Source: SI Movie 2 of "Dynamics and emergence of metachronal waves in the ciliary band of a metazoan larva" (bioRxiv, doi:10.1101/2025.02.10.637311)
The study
The authors hold single trochophore larvae of the marine annelid Platynereis dumerilii (about 24-34 h after fertilisation) on a glass micropipette, film the beating of the equatorial ciliary band (prototroch) at high speed, and perturb it to ask how neighbouring cilia are coordinated. The band is made of multiciliated cells; cilia are about 20 µm long.

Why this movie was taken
It is an example of the laser ablation experiment. A pulsed 355 nm UV laser is fired along a chosen line within the band, with its focus moved up and down, to remove cilia from a small stretch; this usually takes about 20 s. The film covers before, during and after ablation, with text cards or labels marking the sections. Greyscale images, no fluorescent marker described; part of one larva is in view with the band in the imaging plane. Scale bar 20 µm. A clock in seconds is printed; it may restart in each section, and the playback speed is not stated.

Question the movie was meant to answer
How does ciliary beating along the band compare before, during and after a small stretch of cilia is removed?

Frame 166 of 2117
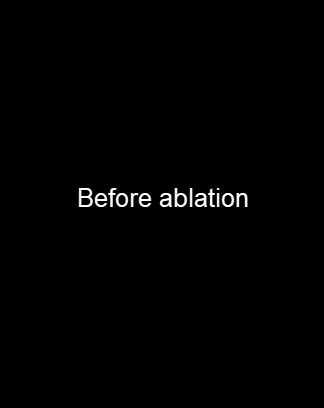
The prototroch of a *Platynereis* trochophore is a belt of multiciliated cells around the larva's equator, and it is the larva's main swimming engine. Each cell carries many cilia about 20 µm long. As in other motile cilia, axonemal dyneins slide the microtubule doublets and bend each cilium through a power stroke and a recovery stroke. Neighbours beat with a small phase lag, so a metachronal wave runs along the band and keeps water moving steadily. From other work, ciliomotor neurons can also arrest or restart the whole band together, so a sudden stop need not be a mechanical effect.

The experiment asks what carries phase from one cilium to the next. Flow, direct contact between cilia and coupling through the cell surface could all do so. Removing a short stretch of cilia opens a gap: if coupling is local, the wave should be disturbed near it, whereas if distant regions set the rhythm, beating beyond the gap should hardly change. A change everywhere could instead be a neural or injury response.

The larva is not yet in view. The "Before ablation" card tells us only that the coming section shows the band before the laser is fired, so its beating will be the baseline.

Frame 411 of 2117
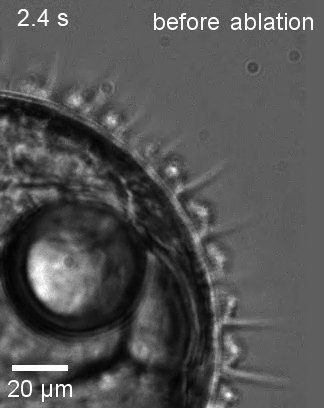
The prototroch is beating in organised metachronal waves, which gives the intact baseline. Along the larva's edge, bundles of cilia stand straight out about 15–18 µm apart within a cell. Between them are compact bright tufts, probably cilia swung out of the focal plane and seen nearly end-on. Nearby cilia therefore occupy different phases of the stroke at the same instant. The crests move steadily along the arc, by about 6 µm in 40 ms, while the surface beneath stays put, so the pattern is a travelling wave and is not fixed to particular cells.

The band is not uniform even when intact. Two narrow stretches about 5–7 µm wide, some 60 µm apart, hardly beat. They are probably the borders between prototroch cells, so one whole cell and parts of its two neighbours are in view. Ablation must be judged against these natural breaks. The body and its large internal sphere, probably a yolk-cell lipid droplet, stay put, so the changing pattern comes from the cilia rather than from body contraction.

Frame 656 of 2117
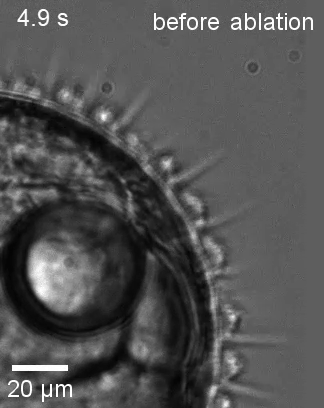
The intact prototroch keeps beating as an orderly metachronal wave, with no arrest from 2.4 to 4.9 s. Most clear crests carry the same sequence: a compact tuft, then an erect bundle on its clockwise side. Phase therefore advances in one sense along this arc. Within the whole cell in the middle of the view, the two ends hold a constant phase lag throughout, so the cell beats as one locked unit.

The stroke probably runs across the band, so cilia would cross the imaging plane twice per beat: extended in the power stroke, then curled near the surface in recovery. Tufts may thus be recovering cilia in this plane, rather than swung out of it as I suggested.

Many erect bundles lie about 15–18 µm apart, while longer intervals of 23–27 µm fall mostly across the borders between cells. At the clockwise border the phase lag slips continuously, because the neighbouring cell beats about 0.6 Hz more slowly. Coordination is thus tight within a cell and looser between cells even before injury, so a slip inside one cell would be the telling effect of ablation.

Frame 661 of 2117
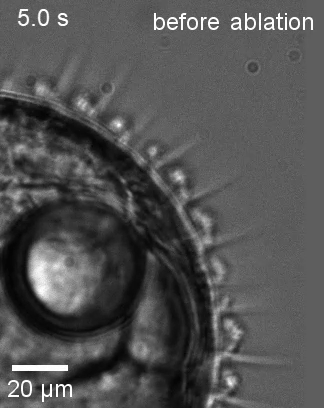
The intact prototroch passes its power-stroke phase to different cilia within about 40 ms. Along all three cells in view, tufts and erect bundles now stand about 6 µm clockwise of the previous crests, roughly 0.4 of a wavelength, while the surface beneath them has not moved. The cilia therefore hand on phase without travelling themselves. Taken alone this shift fits a clockwise wave beating at about 9 Hz or a counterclockwise one at about 15–16 Hz. In another larva of the same study filmed much faster, the wave runs with the erect bundle ahead of its tuft at about 11 Hz. The same tuft-then-bundle order here makes the clockwise, roughly 9 Hz reading more likely.

That order persists at most crests, supporting a fixed phase gradient. The upper arc carries evenly spaced crests, mostly 14–18 µm apart, and the remaining interval of about 23 µm lower down spans a border between cells. Such uneven intervals belong to the normal baseline and probably reflect sparse cilia and loose coupling at the borders.

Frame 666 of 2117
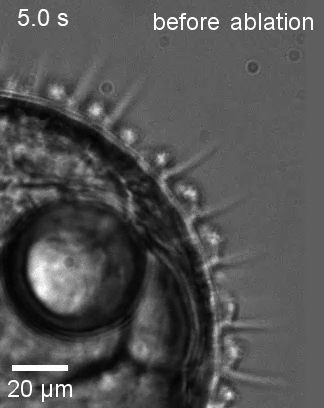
The intact prototroch again passes its stroke phase along the band while the cells underneath stay put. Tufts and erect bundles reappear about 5–7 µm farther clockwise, a little over a third of a wavelength and the same as the previous shift, as expected for a steady beat. Tufts still precede bundles clockwise, as expected if each cilium beats slightly out of phase with its neighbour.

On the upper arc one tuft has no clear bundle beside it, leaving about 28 µm between erect bundles although tufts remain about 14–15 µm apart. This place lies at the border between two cells, where cilia are sparse, so the missing bundle does not mean lost phase order. The roughly 22 µm interval lower down also spans a cell border.

The pre-ablation baseline is continuous beating, probably at about 9–10 Hz, with each cell phase-locked from end to end and no gap other than the narrow cell borders.

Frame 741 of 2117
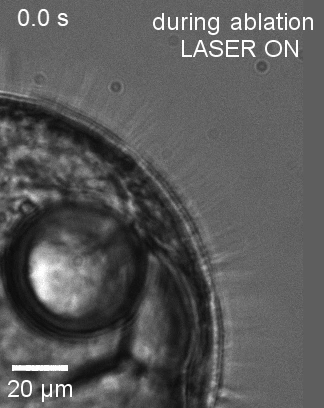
The prototroch has lost its metachronal pattern along this arc, probably because the cilia are folding down against the body in a closure. The alternating tufts and erect bundles are gone. In their place a thin line hugs the surface, with a few faint, fine cilia still standing on the upper arc and right flank. In another larva of the same study, a spontaneous closure looks much the same: all cilia lie flat in a low canopy a few micrometres high.

Ablation of a short stretch cannot easily explain this: the clock reads 0.0 s, and the change spans all three cells in view. A band-wide change fits neural arrest better than lost local coupling. In other work, cholinergic ciliomotor neurons close all these cilia together (PMC5531833), and UV light or handling might trigger that here. The closure could also have begun before the laser, since recording was interrupted. This section has fewer frames per second, so blurred beating is possible, but blur should leave a broad fuzzy rim several micrometres out instead of this thin line.

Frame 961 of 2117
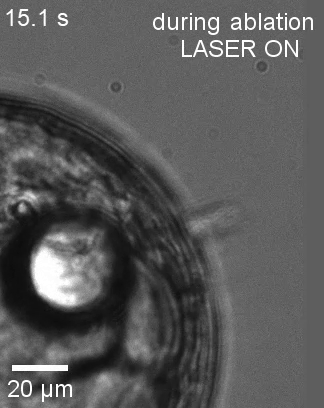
Most of the prototroch stays closed while one small patch of cilia refuses to fold, probably at the laser target. The last faint cilia on the flanks fade by 2.5 s. From then on the thin double contour hugging the body hardly changes from frame to frame, and it pinches in at the border between cells, as a canopy of folded cilia would. This supports a sustained closure, probably neural or driven by calcium, across all three cells in view.

At about 3.6 s a single bundle about 20 µm long springs up on the upper right flank, in the middle of one cell. It keeps its place and general angle and becomes more distinct by 12.6 s, unlike the travelling crests before. Its cilia have probably been damaged so that they can no longer fold with their neighbours, for instance because membrane rupture lets ATP escape and dyneins lock. No cleared gap is evident yet.

From about 14 s the focus shifts, so the altered droplet and blurred edge are not injury.

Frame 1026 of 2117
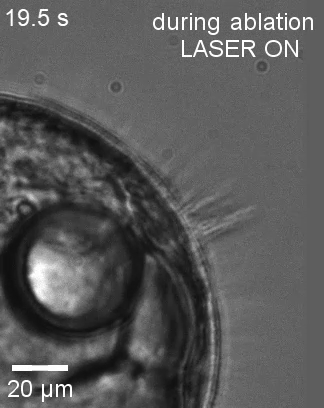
The cilia at the probable laser target remain attached and outstretched through 19.5 s while the rest of the band stays folded, so this patch is disabled rather than cleared. As the focus returns, what looked like one bundle resolves into several fine, straight shafts fanning from about 13 µm of surface, the longest a little over 20 µm, close to full ciliary length. My earlier idea that damaged cilia had clumped into one is therefore weakened. Their neighbours in the same cell hug the surface, so the erect posture belongs to the injured patch and is not the band-wide state. Stiffening by laser injury is the likely cause, for instance if leaking membranes let ATP escape and dyneins lock.

Elsewhere the prototroch shows no metachronal crests, only the thin contour of folded cilia and a faint haze outside it. With the edge sharp again, that absence counts as evidence and fits a continuing closure. The droplet's changing look follows focus, and the body outline shows no contraction. The effect of cilia loss remains untested.

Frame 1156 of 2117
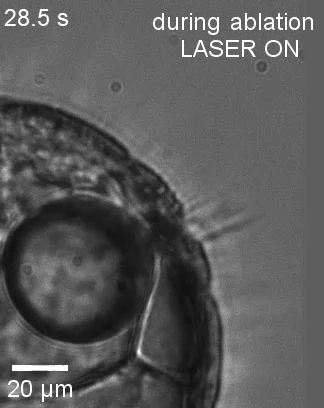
The laser is damaging the cilia at its target, where the canopy of folded cilia is now interrupted. Between 21.1 and 26.9 s the outstretched fan grows fainter and more granular. The focus travels away and back over those seconds, so thinning is likely but not certain. By 28.5 s one shaft still extends slightly over 20 µm, with fainter ones beside it. Some axonemes may have been cut or their cilia shed, while others remain attached but no longer fold.

The new focal plane shows convex lobes about 20–30 µm wide along the band. They are best read as folded cilia lying in low canopies, seen edge-on, and two of the clefts lie at the natural borders between cells. The third cleft lies inside one cell, at the base of the fan, where about 10 µm of surface has no folded cilia. This notch is the first sign that the target has lost normal cilia.

No metachronal crests appear anywhere, so the closure continues and the coupling question waits for the section after ablation.

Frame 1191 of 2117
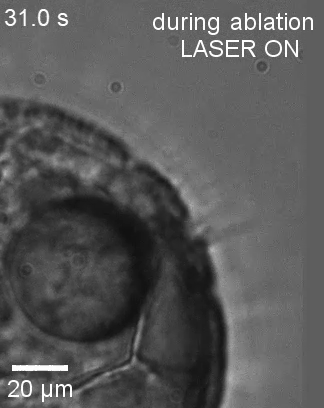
The outstretched cilia at the laser target stay immobile while the rest of the prototroch remains folded, and no clear further loss can be confirmed. The longest shaft keeps the same base and angle at every sampled moment from 28.5 to 30.5 s. Cilia beating at about 10 Hz should have appeared in varied postures, so this patch is probably locked rather than beating. Because neighbouring cilia lie flat, laser damage explains its erect posture better than the band-wide arrest does. The shaft fades at 31.0 s, but the droplet and internal cell borders blur with it, so a focal shift explains the fading better than sudden severing.

The clefts between the convex lobes persist across this shift. Two of them match the natural borders between prototroch cells, whereas the one at the fan's base lies inside a cell and marks the stretch without folded cilia.

No metachronal crests appear, consistent with continued closure, and a clean gap cannot be established while disabled shafts still stand there.

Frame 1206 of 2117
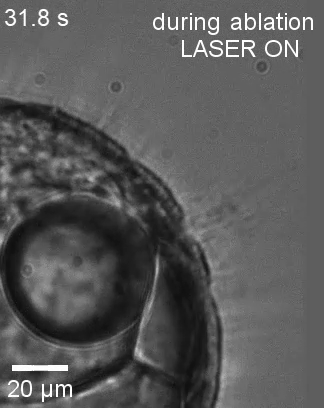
The prototroch's closure is loosening beside the laser target: cilia there stand up within about 0.3 s. From 31.0 to 31.3 s the droplet and internal cell borders keep the same appearance, yet two distinct bundles, each roughly 17–19 µm long, now stand out. They flank the target, one on the clockwise edge of the old fan and one on the folded lobe counterclockwise of it. Cilia of the injured cell can therefore still unfold, so the closure is not permanent and at least some cilia next to the target are not locked.

The two bases lie about 21 µm apart, but one pair cannot show that the metachronal wave has resumed.

By 31.6–31.8 s the focal plane has moved, so the bundles' loss of sharpness is not evidence of severing. Short cilia begin to show along the upper arc, in the neighbouring cell, while the clockwise flank remains folded. A clean gap is not established.

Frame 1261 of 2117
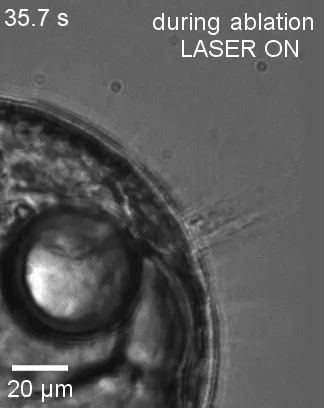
Part of the prototroch briefly opens and then folds again. At 32.1 s erect cilia and short tufts appear along the upper-arc cell and on both sides of the target, while the cell on the clockwise flank stays folded. The cells in view can therefore leave a closure separately. At 32.7 s one bundle about 16 µm long stands on the upper arc with a compact tuft on its counterclockwise side, the order seen in baseline crests. By about 34 s the smooth folded contour is back. This was a short, incomplete restart and not a restored metachronal wave.

The target fan keeps its place and general angle throughout, and by 35.7 s several shafts are clear, the longest about 25 µm. These axonemes are probably disabled but still attached, so the earlier thinning was partly focal. Dark specks among them may be debris from damaged cilia or membrane.

The droplet and cell borders change as the focus moves, which is part of the ablation procedure, so they do not indicate injury. No cleared gap is visible yet.

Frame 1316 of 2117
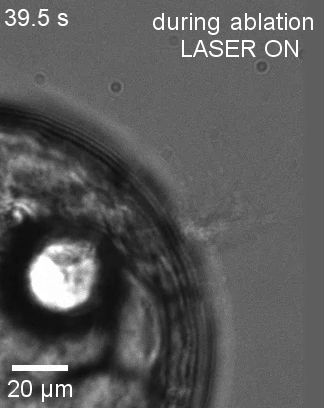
The cilia at the laser target are still attached, although many may be damaged, and the laser has not yet cleared a gap. Between 35.7 and 37.0 s the focus changes little and the fan keeps its base while its shafts rearrange. By 37.0 s a short bundle stands up at its counterclockwise edge, so some cilia beside the target probably still move.

From 37.6 s the fan looks more granular and its straight shafts are harder to trace. By 39.5 s only a compact tuft about 10 µm long is clear, with a faint shaft reaching farther out at a lower angle. Cut axonemes, blebbing membrane or shed fragments caught among the cilia could all give this texture. However, the focus moves steadily over the same seconds, narrowing the droplet's bright centre and blurring the body edge, so true shortening cannot be separated from viewing a different depth.

The flank cilia fade with that blur, so the rest of the prototroch cannot be judged as arrested or beating here.

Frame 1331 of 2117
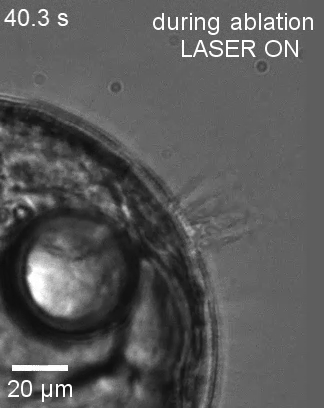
The cilia at the laser target remain attached at close to full length, so the laser has still not cleared this stretch of the prototroch. As the focus returns between 39.5 and 40.3 s, the compact, granular tuft resolves into a splayed fan of separate shafts, the longest about 24 µm. The apparent shortening in my last note was therefore mostly a matter of depth, and its granularity is weak evidence for cut axonemes.

The fan's main shafts now rise from about 16–18 µm of surface, with shorter ones reaching several micrometres farther at its counterclockwise edge. Damage may have spread to more cilia as the laser moved along its line, though this plane could simply include more of them. The shafts diverge and some look slightly bent, instead of gathering into one erect bundle as in a baseline crest, so these cilia have probably lost their shared stroke.

On the upper arc and right flank the thin contour of folded cilia reappears with the focus, so the rest of the band is still closed.

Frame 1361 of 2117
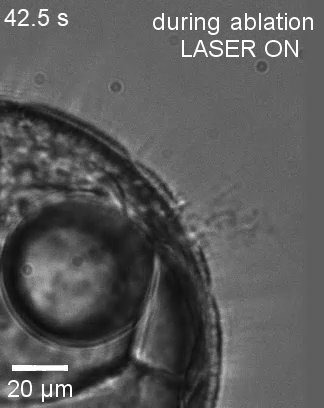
The laser is probably now breaking up the cilia at its target instead of only disabling them. At 40.9 s several shafts are still straight and extend to nearly full length. By 41.4 s, with the droplet and internal cell borders little changed, they have become fainter and harder to trace, so focus alone is an unlikely cause.

By 42.5 s a loose, crinkled tangle lies up to about 25 µm from the surface, and few shafts can be followed back to their bases. Severed axonemes and blebbed membrane, still held near the cell, would look like this, though buckled but attached cilia could too. The focus has moved by then, but the lobed canopy now in view accompanied a straight shaft at 28.5 s, which strengthens the case for real damage.

On either side of the tangle the cilia stay folded against the body, with no metachronal crests. Visible damage therefore remains local while the closure is band-wide. A clean gap is not yet established.

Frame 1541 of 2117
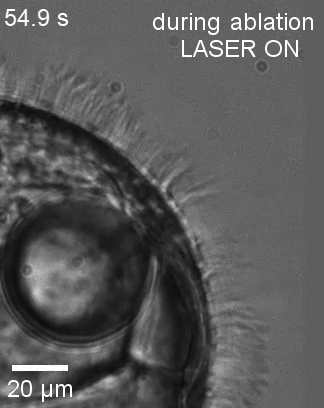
The prototroch comes out of its closure without regaining its wave, and the laser target loses its cilia. The folded canopy persists to about 47.2 s, then cilia unfold along all three cells within about a second, and the double, lobed contour vanishes because its cilia have stood up. From 48.6 s fine shafts of near-full length are resolved along the whole arc, and their posture changes at every sampled moment, so they are not arrested. Neighbours share a posture over tens of micrometres instead of forming spaced crests; at 54.1 s part of the injured cell is folded while cilia on both flanks stand upright. The cells are probably moving slowly or intermittently, each largely in unison. Other work links arrest to rising calcium and renewed beating to its fall (PMC5531833), so a lingering calcium load could delay the wave.

At the target, the crinkled tangle is still present at 50.8 s and is mostly gone by about 53 s, as dark specks scatter among the moving cilia. By 54.9 s roughly 15 µm of surface inside one cell is nearly bare between ciliated parts of the same cell. This is the first convincing gap.

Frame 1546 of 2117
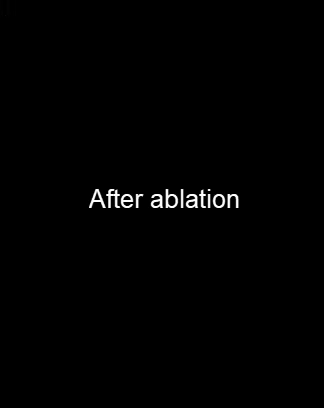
The ablation section ends with the prototroch out of its closure but not yet beating metachronally, and with one stretch stripped of most of its cilia; the larva is now hidden by the "After ablation" card, so nothing new can be said about its beating. At 54.9 s, the last view, roughly 15 µm of surface inside one cell was nearly bare, with cilia on both sides of it. That gap is about one baseline wavelength, wide enough to break most direct contact between cilia across it, although flow or the shared cell surface could still couple the two sides.

The next section must first show whether the wave returns. If crests come back on both sides at about 16 µm spacing, each part can sustain its own rhythm without the missing cilia. The sharper test is the phase lag across the gap: the two halves of this cell were locked before ablation, so a slipping lag would mean that the cilia themselves carry phase. The time elapsed behind the card is unknown, so recovery cannot be timed from here.

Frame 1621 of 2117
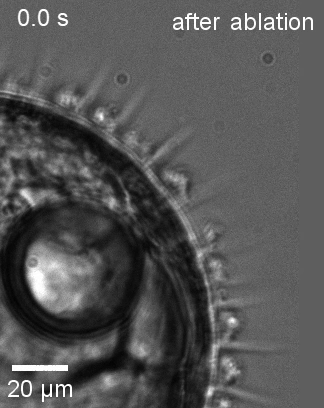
The prototroch has regained its metachronal pattern on both sides of the injured stretch. Upper-arc and lower-flank cilia again occupy different stroke phases, with erect bundles mostly 14–18 µm apart and tufts on their counterclockwise side, as before ablation. One frame cannot prove motion, but this pattern does not fit a closure or the shared postures seen under the laser. The band-wide stop was therefore probably a reversible neural or UV response; recovery time is unknown.

At the target on the upper right flank, roughly 10 µm of surface in the middle of one cell lacks tufts and erect bundles, apart from faint shafts leaning over its counterclockwise edge. Between this gap and the next cell border, a short patch of the same cell keeps two tufts with thin shafts, so its cilia survive. The injured cell is thus divided into a longer part and a short remnant. Matching order on both sides suggests each region can form its wave locally, but flow could still carry phase across.

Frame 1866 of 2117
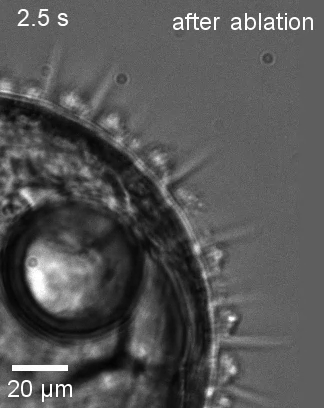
The injured cell now runs two separate metachronal waves, one on each side of the gap. About 10 µm of surface stays nearly still, with the beating signal there down to about a fifth of that beside it. The parts on either side keep beating, but their phase lag, which was constant before ablation, slips by about one full cycle in 2.5 s. If the wave runs clockwise, the longer counterclockwise part beats at about 9.3 Hz and the short clockwise remnant at about 9.8 Hz. Losing a few cilia therefore neither stops the band nor clearly alters its crest spacing, yet it breaks coordination within a single cell.

This argues that the cilia pass phase to close neighbours, and that a shared cell body, common nerve input and whatever flow crosses the gap are together too weak to keep the halves locked. The thin shaft seen repeatedly just clockwise of the gap belongs to the remnant, which alternates between shafts and tufts and so is beating.

Wide bundle intervals on the upper arc and lower flank again span the cell borders and need not be injury.

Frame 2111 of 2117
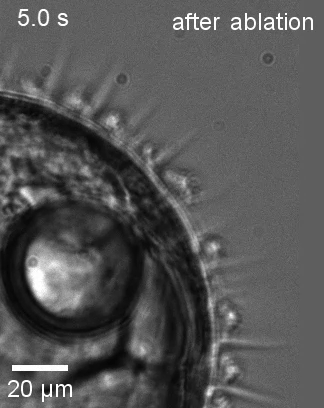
The prototroch keeps beating metachronally on both sides of the gap to the end of the recording, with no sign of renewed arrest. The two parts of the injured cell stay unlocked: their lag slips by roughly another cycle between 2.5 and 5.0 s, with the short clockwise remnant still about 0.5 Hz faster. The gap itself gains no regular bundles or tufts, so it has neither closed nor been bridged.

The remnant carries thin shafts and small tufts that replace one another from moment to moment, so its cilia are weak-looking but active. By 5.0 s clear bundles on the upper arc and lower flank stand about 14–17 µm apart, close to the intact spacing.

Over this interval the longer part of the injured cell also begins to drift relative to the cell counterclockwise of it, which held a nearly steady lag before. The clockwise border slips too, but it did so before ablation. A steady wave in such a short remnant suits local generation by neighbouring cilia, with little help from distant parts of the band.

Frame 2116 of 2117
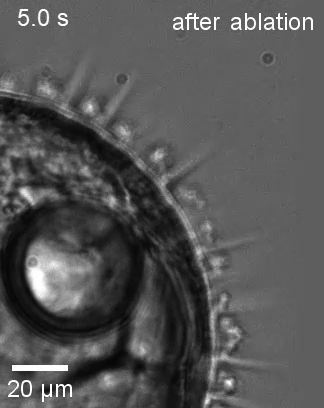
The prototroch passes its stroke phase along the band on both sides of the gap. Between these two closely spaced moments, tufts and bundles reappear about 5–6 µm farther clockwise on the upper arc and lower flank, and about 5 µm farther within the remnant just clockwise of the gap, while the cells stay put. The intact band shifted by about 6 µm over a similar interval, so wave direction is probably unchanged and beat frequency little changed.

Within the remnant, a thin erect bundle about 19 µm long now stands beside a small tuft on its counterclockwise side, the normal order. The 65 µm without strong bundles that could be drawn here at the previous moment is therefore mostly beating cilia and a natural cell border; only about 10 µm is truly still.

The movie thus supports local, robust wave generation. A gap shorter than one wavelength was enough to let two parts of one cell slip out of phase, while each went on beating with near-normal spacing and order.

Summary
The prototroch is a belt of multiciliated cells whose cilia beat slightly out of phase, so a metachronal wave carries water along while the cells stay put. One whole cell and parts of two neighbours are in view. Before ablation (0–5.0 s) erect bundles stood about 15–18 µm apart, each with a tuft on its counterclockwise side, and crests moved about 6 µm clockwise per 40 ms. The two halves of the middle cell held a constant phase lag, whereas the border with the clockwise cell already slipped.

Under the laser (0–54.9 s) the band was probably closed, with cilia folded against the body, until about 47 s, apart from a partial opening at 31–34 s. Only the target's cilia stood out, unable to fold. They became a tangle by 42.5 s and were mostly gone by about 53 s. The band unfolded at 47.5–48.3 s but moved without regular crests.

After ablation (0–5.0 s) metachronal waves returned on both sides of a still stretch about 10 µm wide inside the middle cell.

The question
Crest spacing, tuft-bundle order and probable wave direction are similar before (frames 411–666) and after (1621–2116). What changes is coordination across the gap. The halves of the injured cell were phase-locked before, and afterwards slipped by about two cycles in 5 s, the short clockwise remnant beating about 0.5 Hz faster. A small loss of cilia therefore spares the wave but splits it, which favours coupling between close neighbours; the shared cell body, nerve input and flow did not keep the halves locked.

Beating at about 9–10 Hz assumes a clockwise wave; the sampling used here would also allow about 15–16 Hz counterclockwise. Another larva in the study, with the bundle ahead of its tuft and about 11 Hz, favours the first. Frames under the laser are too slow to measure beating.

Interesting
1. All three cells in view closed together around the laser exposure. Its length, tens of seconds, is far beyond the sub-second spontaneous closure in a companion movie. UV or injury may have driven the cholinergic neurons that close these cilia (PMC5531833), or loaded the cells with calcium. I am fairly confident of closure, less of its cause. Firing the laser beside the band, with calcium imaging or the neurons silenced, would test it.

2. When the closure ended, cilia moved for seconds in shared postures before any wave was seen. Unfolding and metachronal order may be separate steps, perhaps because beating must pass a threshold speed before neighbours entrain. This is a guess; high-speed filming through the recovery would test it.

3. The remnant, about 15 µm long, kept its own wave. Wave direction may be built into the cells, through ciliary orientation or stroke asymmetry. The order is clear, the explanation a guess. Shrinking the remnant further, changing fluid viscosity and staining basal bodies could separate these possibilities.

